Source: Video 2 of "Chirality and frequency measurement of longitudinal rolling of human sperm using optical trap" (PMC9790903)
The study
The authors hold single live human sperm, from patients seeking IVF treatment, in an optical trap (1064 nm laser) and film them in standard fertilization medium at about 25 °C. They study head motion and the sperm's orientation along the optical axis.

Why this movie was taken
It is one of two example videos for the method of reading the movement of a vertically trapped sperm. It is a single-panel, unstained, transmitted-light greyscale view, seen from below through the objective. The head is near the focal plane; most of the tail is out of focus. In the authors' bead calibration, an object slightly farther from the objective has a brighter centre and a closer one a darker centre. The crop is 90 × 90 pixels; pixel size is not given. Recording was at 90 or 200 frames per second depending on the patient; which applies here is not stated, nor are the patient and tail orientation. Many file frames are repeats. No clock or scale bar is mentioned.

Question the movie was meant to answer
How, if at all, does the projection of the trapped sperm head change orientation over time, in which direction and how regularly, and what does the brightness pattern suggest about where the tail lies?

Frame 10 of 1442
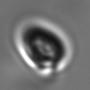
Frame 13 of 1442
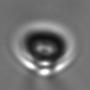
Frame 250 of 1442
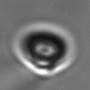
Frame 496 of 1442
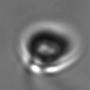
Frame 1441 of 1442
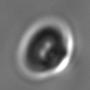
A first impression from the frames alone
Brief near-arrest of an otherwise continuous roll, then restart in the same sense. Seen: the kymograph has one conspicuous break in its striping here. Closer viewing during the notes showed only about 20° of turn where about 200° is usual, with a rounder, darker-centred head and no bright spots or outer streak. Rolling then resumed in the same sense. Inference: because posture and roll changed together, the cell may have straightened in the trap or moved toward the objective, taking the neck out of its usual lean, while useful flagellar torque dropped. A short pause in the beat, a switch to a more planar waveform, or a passing contact or debris are the main options. A spontaneous pause and restart would suggest that the flagellar drive has discrete states and does not only fade.

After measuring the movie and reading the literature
Trapped sperm briefly stalls mid-roll, then continues
Once in a movie of about 53 turns, a human sperm spinning about its long axis in a laser trap stops for roughly the time of half a turn, in a position it normally passes quickly, and then carries on in the same direction; why it stops cannot be seen.

A human sperm held upright in a laser trap spins about its long axis. Here its head turns counter-clockwise by about 40 degrees per distinct image, nine images per turn. Once in about 53 turns, near frame 1123, it stops: the next steps are 19, 0, -1, -4 and 11 degrees, and then rolling resumes at full rate in the same direction. No other five-image run is nearly as static (lowest correlation 0.85 against 0.56). Images are not repeated and the background is steady. The stall is real.

What caused it was not testable: the tail, trap height and laser power are not available, and one focal plane cannot separate tilt from a move toward the objective.

The first reader tied the stall to a posture change. Most of that look is an ordinary phase, seen for single images elsewhere and in the paper's Fig. 2B; the cell stays there 5-6 images instead of 1-2. Some change is genuine: 1126 and 1132 are the worst-matched images in the movie and have its darkest centres, and the head sits toward the tail-lean side throughout (93rd-98th percentile). That leaves room for a small tilt or shift. No posture change is seen before the roll slows. Back-and-forth rotation during the stall is mostly below the fitting error.

I compared it with Video 4, the authors' stuck cell, which sits at 78 +/- 8 degrees; the stall is at 69-74. A shared preferred angle is not supported by the rest of this movie: 5 of 24 other slow steps lie at 60-80 degrees (p 0.19), 6 of 7 other slow episodes are slowest elsewhere, and 32 other images resemble Video 4 as strongly. A wider band reaches p 0.02, but was picked after looking. A comparable stall occurs in 1 of 3 rolling-cell movies; Video 1 has two weaker holds at another angle and Video 5 none.

The best explanation is a short pause from a temporary resisting torque (about 50%, inferred), with a spontaneous lapse of the beat next (about 30%). Nothing here shows discrete motor states.

The source paper already defines pausing, counts it against trap height and blames surface contact, without mentioning this event or giving any pause's duration or course. Mouse sperm also show abortive rolls. What remains new is the image-by-image course of one brief pause in one cell. Many pauses, filmed with the tail in view and with trap power and height logged, would be needed for more.

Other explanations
1) Spontaneous lapse or change of beat: about 30%. For: no visible external cause, rare postures, slow episodes at scattered angles, mean step falling from 45 to 35 deg between first and last 60 images. Against: nothing positive shows the beat changing; the tail is out of view.
2) Straightening or shift toward the objective that removes torque: about 12%. For: darkest centres of the movie at 1126/1132, and a sustained offset to the tail-lean side. Against: entry is an ordinary roll phase with the roll already slowing (+19 at 1123), so no earlier posture change is seen; the offset is not compared phase by phase; outline size mostly ordinary (1123 is at the 98th percentile in short axis).
3) Debris, stage jolt or laser dip: about 5%. For: the offset above; power not logged. Against: no particle or background change seen.
4) Uneven camera timing alone: under 5%. Against: the middle images lie off the normal posture set, so denser sampling of normal rolling would not give them. It could still distort the duration and other slow steps.

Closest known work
Nearest: PMC9790903 (source, opened). Same: longitudinal rolling of trapped human sperm that stops and restarts, counted by trap height. Left as new: only the image-by-image course of one short pause. PMC4354980 (opened, passages): episodic and abortive rolling and transient attachment in mouse sperm; different species, no trap, concerns changes of side. PMC10729817 (opened, passages): conserved head-rotation direction in free human sperm; consistent with restart in the same sense. PMC3926395 (opened, passages shown): rotation of trapped human sperm; the passages returned report no mid-roll stop. PMC10400645 (opened by word search): no match for pause, stop, stuck or intermittent. PMC6023239 (abstract only): alternating roll chirality in mouse sperm.

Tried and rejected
Repeated or spliced frames (all images distinct). Inner-dark-region angle (unreliable; replaced by outline fit). Whole posture unique to the stall (only 1126 and 1132 are clearly unusual). Preferred stall angle shared with the stuck cell (tested; not supported within this movie). Angular rocking during the stall (mostly below the fit spread). Special resemblance to Video 4 (32 other images match as well or better than 0.88). Video 1 ellipse angles (ambiguous; image similarity used). Beat frequency from five aliased images (not attempted).

